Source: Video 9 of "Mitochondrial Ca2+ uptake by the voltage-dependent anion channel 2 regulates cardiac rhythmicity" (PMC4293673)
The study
The authors study how calcium handling in heart muscle cells relates to the heartbeat. They use zebrafish embryos, including the mutant tremblor, which lacks a working heart sodium-calcium exchanger (NCX1h), and test what small compounds and VDAC2, a channel of the outer mitochondrial membrane, do to heart contraction.

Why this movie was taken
It belongs to a set of four comparing wild-type and tremblor embryos, each with or without VDAC2 mRNA. This one is a wild-type embryo injected with zebrafish VDAC2 mRNA at the one-cell stage and filmed at 1 day post fertilisation (dpf). The paper gives a dose of 25 pg for tremblor embryos; the dose for this embryo is not stated separately. Single panel, apparently colour transmitted light, with no fluorescent marker described. The caption says the heart is filmed and mentions atrium and ventricle, but nothing is labelled in the frames. 325 frames; no clock or scale bar is visible, and frame interval and scale are not stated for this movie.

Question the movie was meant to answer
How does the heart of a wild-type embryo move after VDAC2 mRNA injection?

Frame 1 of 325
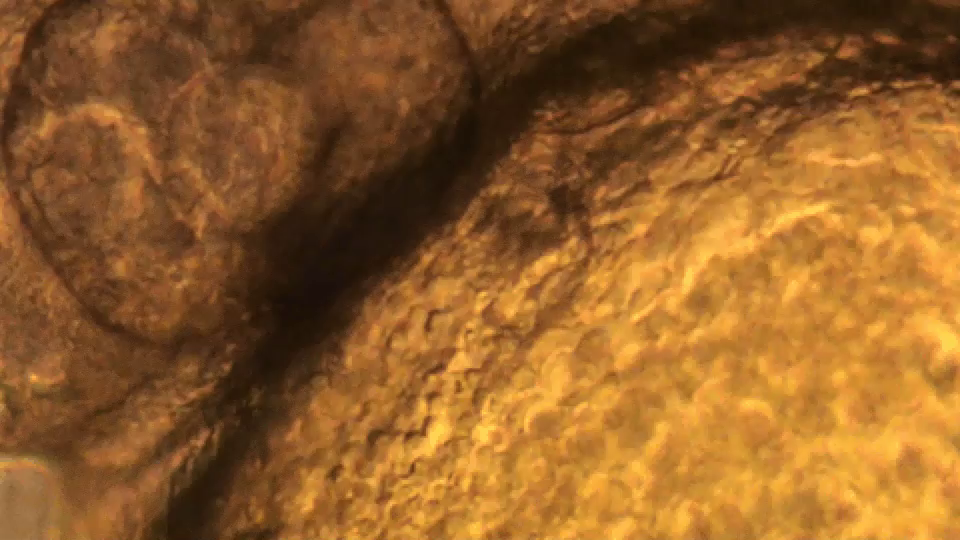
This is the cardiac region of a living wild-type zebrafish embryo at about one day of development, when the heart is still a simple tube: an inner endocardium, extracellular jelly, and a thin sleeve of cardiomyocytes lying between head and yolk. Large, coarse yolk granules fill much of the view. The rounded, sharply bordered tissue on the other side of the deep shadowed cleft is probably the head, perhaps including the eye. The heart is probably in or near the thin, darker, folded tissue on the yolk margin beside that cleft, but without a label or motion I cannot outline it or tell atrium from ventricle.

In such hearts, each action potential lets calcium into the cardiomyocytes, calcium activates the sarcomeres, and relaxation follows as pumps and NCX1h clear it. Here NCX1h is intact. The added mRNA should raise VDAC2, which can help pass calcium toward mitochondria, so the test is whether extra mitochondrial uptake disturbs a beat that already works. In tremblor, where calcium clearance fails, the same channel is tested as a rescue.

The tissue looks intact, with no obvious swelling around the presumed heart. One still cannot show whether the heart is contracting or relaxing, or whether its beat is coordinated.

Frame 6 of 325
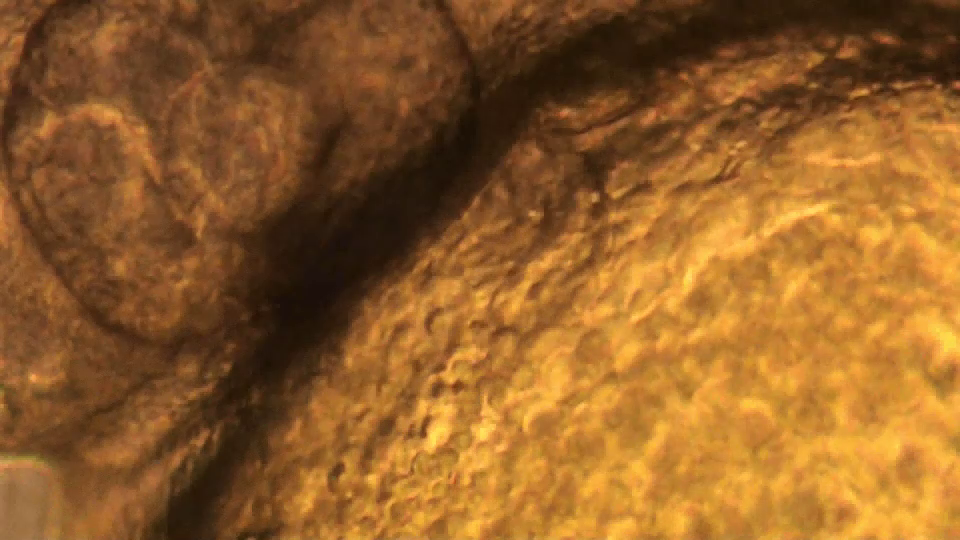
The heart wall is moving, which places the beating tissue: it is the translucent patch on the yolk side of the cleft. Its dark, compact folds open over these few frames into a paler, broader, rounded outline, and the tissue inside moves along the heart's long axis, away from the field of small round bodies over the yolk. The head outline stays still, so this is local motion and not a body twitch.

The change probably shows cardiomyocytes relaxing as the chamber refills, with calcium returned to stores by SERCA and expelled by the intact NCX1h. Added VDAC2 may help mitochondria take up some, but that cannot be seen here. A contracting segment sliding through focus could look similar, so the phase is provisional, as is the chamber.

The small round bodies between the heart and the main yolk also shift, on average toward the heart, which is what refilling would draw. Some that I first took for yolk granules may be primitive blood cells in the broad channel over the yolk leading to the inflow. Less than one clear cycle is visible, so rhythm cannot be judged.

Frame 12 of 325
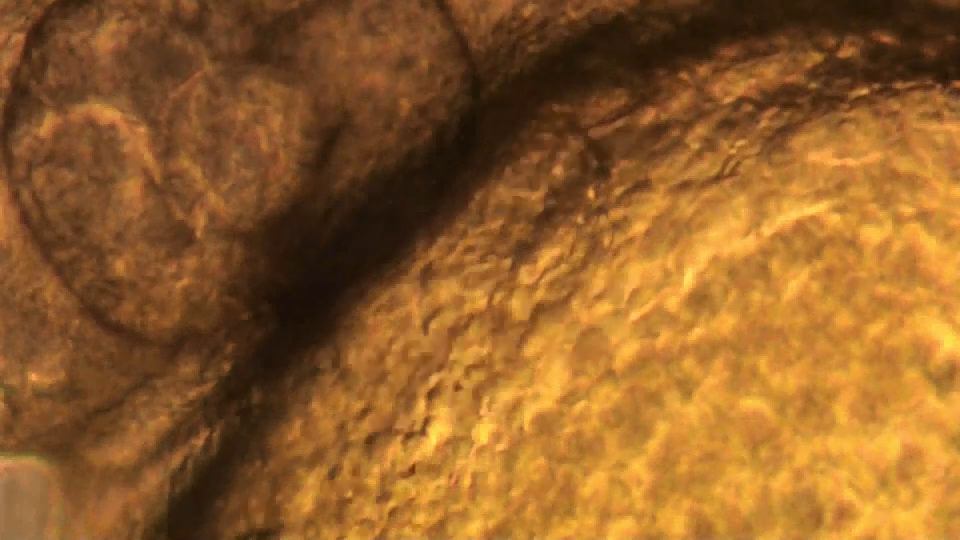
The chamber seems to finish filling and then pause, before its wall and contents shift again. The rounded outer wall becomes a smoother, sharper arc up to about frame 9 and barely moves through frame 11. By frame 12 the arc has drawn back slightly and the inner folds have rearranged. This fits cardiomyocytes resting at low calcium until the next action potential starts shortening. The reversal of the wall is small and seen in only one frame, so the onset of contraction is only a possibility.

The small round bodies over the yolk hold their places during the pause, then at frames 11 to 12 begin to slip back, away from the heart, while the deeper yolk stays nearly still. Material driven back from the heart supports my guess that some are primitive blood cells. A segment at the inflow end starting to squeeze before any valve exists would push them this way.

A pause between movements suggests the wall is not quivering continuously, as tremblor hearts do, but regularity needs more beats.

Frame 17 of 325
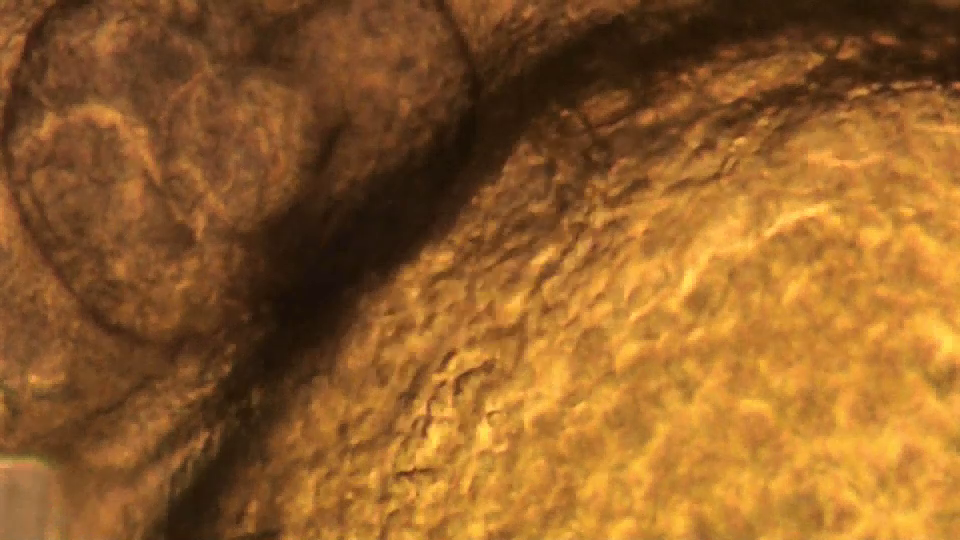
The contraction now spreads through the heart, which supports frame 12 as the start of shortening. The arc loses definition over the next few frames, and by frames 16 and 17 the wall is darker and creased, though it has not reached the compact folds described at the start. Calcium released onto the sarcomeres is probably shortening the cardiomyocytes and squeezing the tube, but the cycle is still under way, so rhythm cannot be judged.

The movement looks sequential. Tissue and round bodies at the end nearest the yolk pool move most in frames 12 and 13, and the bodies go away from the heart until about frame 14. The tissue nearer the arc creases most at frames 15 to 17, when the bodies have turned and started back toward the heart. A wave that starts at the venous inflow and travels away from it would do this: the inflow segment squeezes first, spills some cells backward, then relaxes and refills while the next segment shortens. In other zebrafish at 20 to 30 hours, the tube likewise contracts from the atrium to the ventricle (PMC3751826). Twisting through focus could add to the creasing.

Some of the bodies look joined into ridges here, so part of that texture may be puckered wall or covering tissue.

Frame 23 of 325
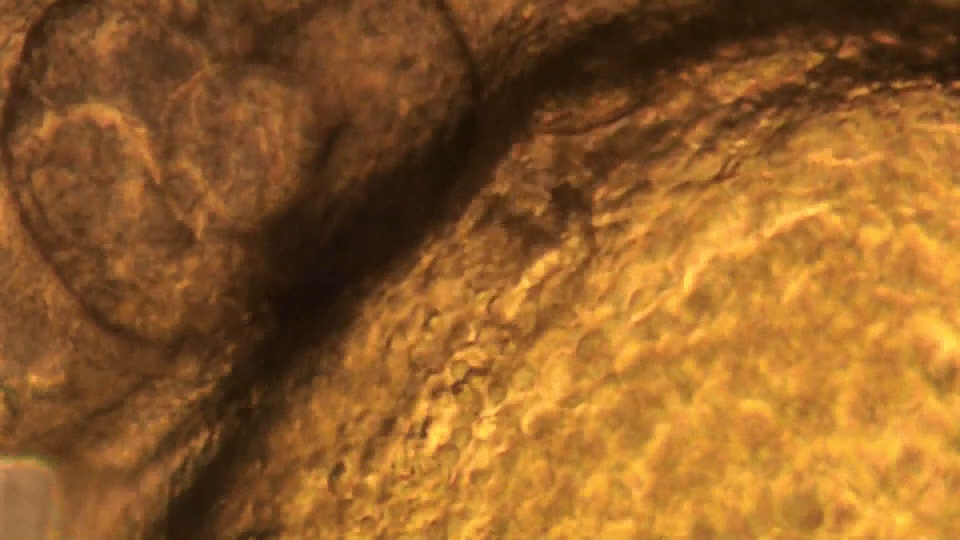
The heart is still working through its beat, and the strongest compaction of its wall comes only now. The yolk-facing edge first redraws as a thin line in frames 18 and 19. The tissue then gathers into a rounded mass by frames 20 and 21, and dark, dense folds appear within it in frames 22 and 23. Shortening cardiomyocytes would thicken and bunch the sleeve like this, although blood cells crowding the lumen or a deeper segment turning into focus could also darken it.

The darkest state now resembles the opening frames, so one cycle may last about 22 frames. A second repeat is needed to test that.

Beside the heart, ridges have given way to distinct round bodies that move toward the heart through this whole interval while the deeper yolk makes no net progress. This favours blood cells for many of them. If so, the inflow segment is refilling from the yolk pool while the segment with the folds is contracting, the alternation expected when one part of the tube fires before the next.

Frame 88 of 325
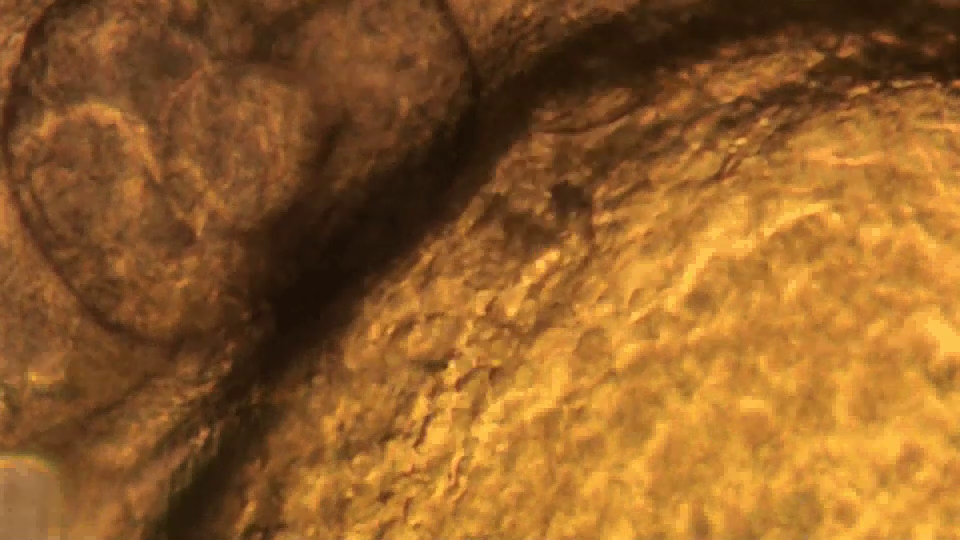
The heart is beating with a regular rhythm, which settles the test I left open. The same dark, angular folds reappear at frames 23, 44, 66 and 88, so the cycle of about 22 frames holds and three beats separate the last note from this one. Each beat keeps its order: the folds open into a rounded arc within about five frames, the arc holds briefly, then the tissue gathers again over about ten. Such repeatability suggests a steady pacemaker and cardiomyocytes that reset their calcium every beat, with no sign of the quivering known from tremblor. Extra VDAC2 is evidently compatible with this, though any subtle effect needs the uninjected control.

The folds return almost unchanged while the small round bodies beside them are arranged differently each time. This favours wall over crowded blood cells for the folds, and passing blood cells for many of the bodies.

Those cells also give a phase to the beat. In every beat they slip away from the heart for four or five frames as the arc ends its hold (frames 75 to 79 in one of them), then run toward it while the arc segment gathers and, more slowly, while it reopens. The inflow segment therefore probably contracts first, and the gathering of the arc segment is probably its own later contraction, with the quick opening as refilling.

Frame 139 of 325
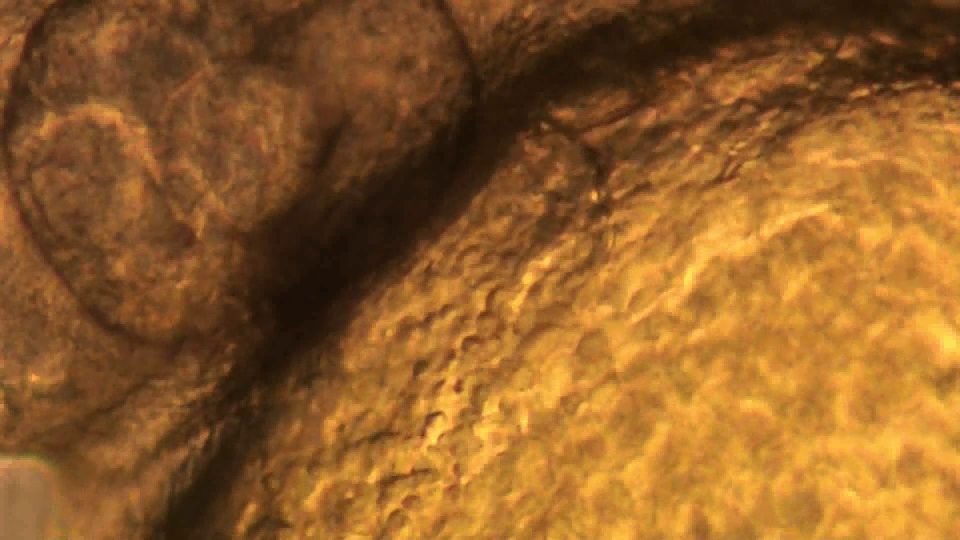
The heart keeps the same rhythm and the same range of motion, with no sign that its beat is running down. The dark folds seen at frame 88 return almost unchanged at frames 110 and 131, and the rounded outline at frame 139 closely matches that at frame 117. The wall opens within about five frames, stays rounded for several more, then creases and gathers over the next nine or ten.

Returning to the same extremes suggests that the cardiomyocytes take up and clear similar amounts of calcium each beat. If extra VDAC2 is sending calcium into mitochondria, this is not visibly weakening contraction or causing calcium overload, though calcium itself is not measured. No beat is dropped in this stretch.

The round bodies beside the heart lie in a different arrangement at frames 117 and 139, although the wall matches, which again favours passing blood cells. Their pulse repeats too: almost still at frames 117 to 119, back from the heart by frame 122, then well forward toward it by frame 139. The forward run is larger than the slip back, so the heart is drawing cells in with each beat, and the wall's gathering phase again fits contraction of a segment downstream of the inflow.

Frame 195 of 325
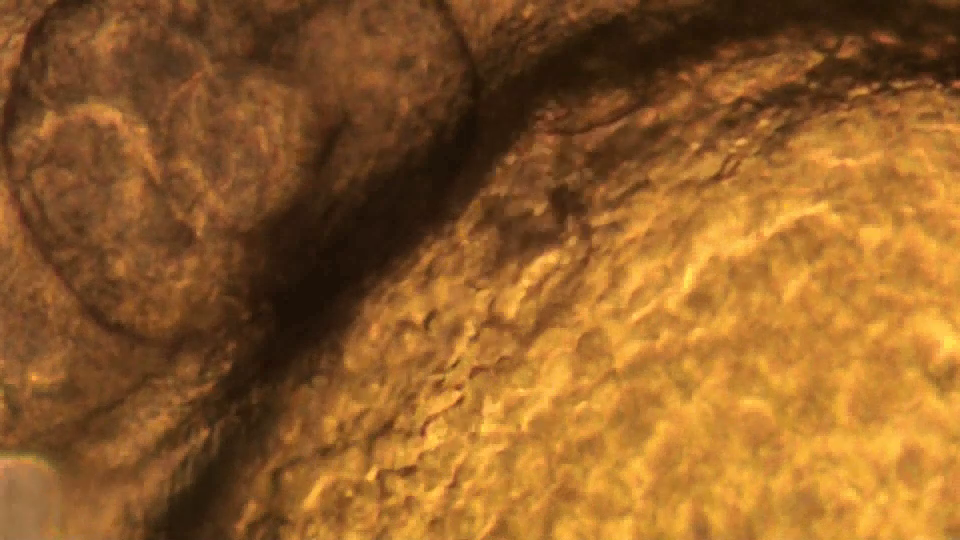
The heart is still keeping time and repeating the same full movement: the dark folds return at frames 173 and 195, as they did at frame 23. That spacing fits eight beats of 21 to 22 frames, with none dropped. A steady pacemaker with nearly complete calcium reset on each beat would produce this, and the wall shows neither progressive weakening nor uncoordinated quivering. Any extra VDAC2 is therefore tolerated on this timescale.

The gathering itself has two steps. The wall opens by frame 179 and holds its arc to frame 184, but the arc breaks up quickly, by frame 187. A smoother yolk-facing edge then forms by frame 192, before the folds return. The two steps probably reflect neighbouring heart segments activated in sequence, though one segment twisting through focus could contribute.

The probable blood cells support the sequence. They slip away from the heart from about frame 183 to 187, just as the arc breaks up, then run toward it through frame 195 while the arc segment gathers. A contracting inflow segment without valves would push some cells back, and its relaxation would draw them forward while the next segment contracts. Brief reversed flow is known from other zebrafish hearts before valves form (PMC2773122).

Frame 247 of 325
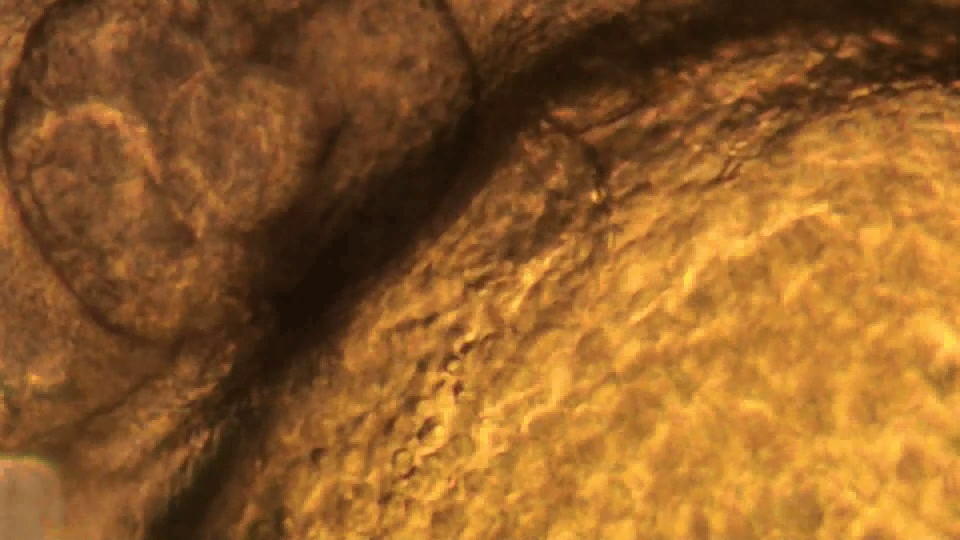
The heart is still beating at the same pace and over the same range. The dark folds of frame 195 return at frame 239, two beats later, and the full arc of frame 225 is back at frame 247. Cardiomyocytes therefore seem to reset calcium from beat to beat, and I see no weakening, quivering or swelling that would suggest added VDAC2 is disturbing a heart with intact NCX1h.

The order repeats too: the arc holds to frame 228, breaks up by frame 231, gathers by frame 236, folds at frame 239 and reopens by frame 244. The probable blood cells over the yolk slip away from the heart from about frame 226 to 230, run toward it fastest from frame 231 to 236, keep moving in more slowly while the wall reopens, and nearly stop by frame 247. The fast run probably fills the relaxed inflow segment while the arc segment contracts. The slower run during reopening fits blood being passed on as the arc segment refills. I cannot trace single cells through the heart, so this sequence remains an inference from the timing of wall and flow.

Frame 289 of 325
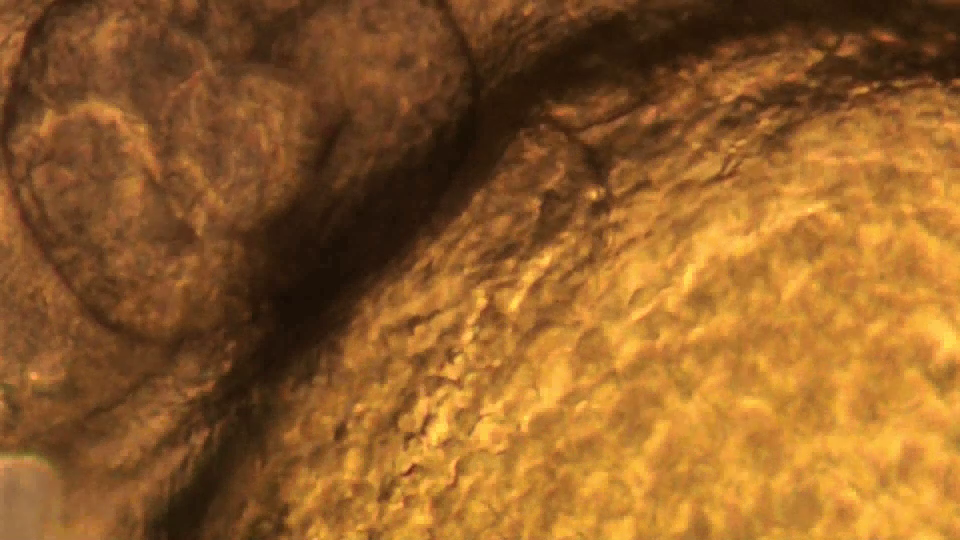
The heart keeps the same steady beat. The dark folds of frame 239 return at frame 283, two beats later, and the rounded arc of frame 267 is back at frame 289 after one 22-frame cycle. Twelve returns of the folds since frame 23 average just under 22 frames each. With no slowing or weakening visible, a stable pacemaker and nearly complete calcium reset on each beat remain the simplest explanation, with intact NCX1h probably exporting calcium despite added VDAC2. Without a frame interval, the heart rate is unknown.

Within this beat, the arc collapses between frames 270 and 273, and the tissue draws back from the far border until its folds are densest at frames 281 to 283. It reopens by frame 289. Movement rises first at the end of the heart nearest the yolk pool and several frames later in the segment that folds, which fits activation running from the inflow outward, though twisting is not excluded.

The probable blood cells are pushed back from the heart while the arc collapses, then move toward it both while the tissue gathers and, more slowly, while it reopens. They advance further than they retreat, so each beat makes net progress.

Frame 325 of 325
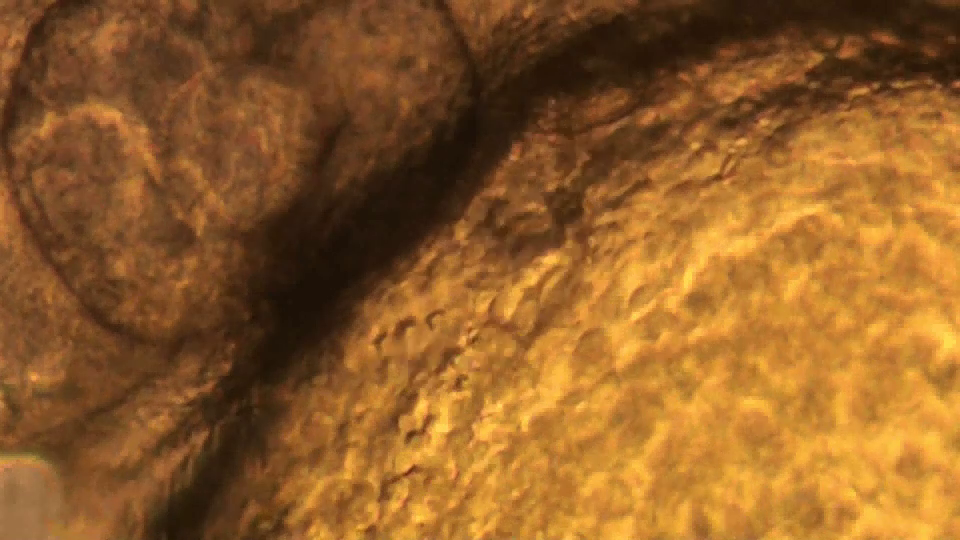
The heart ends the movie still completing full, coordinated beats. The dark folds seen at frame 303 return at frame 325, about 14 beats after frame 23 at an average of just under 22 frames each, so neither pace nor range of motion has visibly declined. The cardiomyocytes therefore probably reset their calcium fully on every beat.

The order also holds: the folds open by frame 309, the arc persists to frame 314 and collapses by frame 317, a sharp yolk-facing edge appears by frame 322, and the folds follow. The probable blood cells nearly hold while the arc persists, slip back from the heart as it collapses, then run toward the heart again. One segment, probably nearer the inflow, therefore seems to refill while the arc segment contracts, as expected of a wave travelling along the tube, although twisting through focus may add to the wall's changes.

Nothing here resembles the uncoordinated quivering of tremblor, so extra VDAC2 seems compatible with a normal rhythm when NCX1h is intact. The uninjected wild-type heart of the same series also beats regularly, but without a stated frame interval or a shared view, subtle effects on rate or force cannot be judged. This movie cannot show VDAC2 rescue or mitochondrial calcium uptake.

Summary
The heart of a zebrafish embryo at 1 dpf is a tube whose cardiomyocytes shorten when an action potential raises calcium, then relax as SERCA and NCX1h clear it. Here the wall beats beside the yolk while the head stays still. Within a beat, dark folds (frame 1) open into a rounded arc (about frames 6 to 11), which then breaks up. The tissue creases (frame 17), gathers into a mass and folds again by frame 23. The folds recur at frames 88, 195, 283 and 325. Across every frame the beats are 21 to 22 frames apart (mean 21.6), with none dropped and no loss of range. A steady pacemaker and reliable calcium reset probably explain this. Round bodies over the yolk, probably blood cells, slip away from the heart for four or five frames in each beat (frames 11 to 14 in the first), then move toward it for most of the rest, with net progress inward. The inflow segment therefore probably contracts first, and the arc segment contracts as it gathers and refills as it opens. Atrium and ventricle are not labelled, and calcium was not measured.

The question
After VDAC2 mRNA injection, this wild-type heart beats rhythmically and with coordination. The same wall positions return in the same order, at nearly constant spacing and range, and blood cells are drawn in on every beat. Compared in the same way, the uninjected wild-type heart at this age (Video 8) also repeats regularly, every 26 frames, while the tremblor heart (Video 10) moves without a repeating cycle. The movie answers the question clearly for rhythm: frames 1 to 23 show one full sequence, and frames 23, 88, 195 and 325 show its repetition. For everything else the answer is partial. With no frame interval, 21.6 and 26 frames per beat cannot be turned into rates or safely compared, and without identified chambers output cannot be measured. One embryo of each kind cannot show that VDAC2 changed nothing, and the movie does not confirm VDAC2 overexpression or mitochondrial calcium uptake.

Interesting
1. The beat travels. Movement rises first at the end nearest the yolk pool (about frames 11 to 13) and later in the segment that folds (about frames 15 to 23). Other zebrafish tube hearts contract from atrium to ventricle (PMC3751826). I am fairly sure of the order and less sure how much twisting through focus adds. Fast light-sheet imaging with a myocardial calcium reporter would separate them.

2. The probable blood cells reverse briefly in every beat (for example frames 183 to 187 and 314 to 317). Reversing flow is known in the heart before valves form, mostly between atrium and ventricle (PMC2773122); here it is seen in the pool over the yolk, perhaps because the inflow segment squeezes cells both ways. Confidence in the direction is good, in the cause moderate; tracking gata1:dsRed cells would test it.

3. Beat spacing varies little despite added VDAC2. Intact NCX1h may keep calcium export sufficient, or mitochondrial uptake may already be limited downstream, for example at MCU. This is speculative. Measuring beat variability and mitochondrial calcium across VDAC2 doses, with and without MCU, would test it.

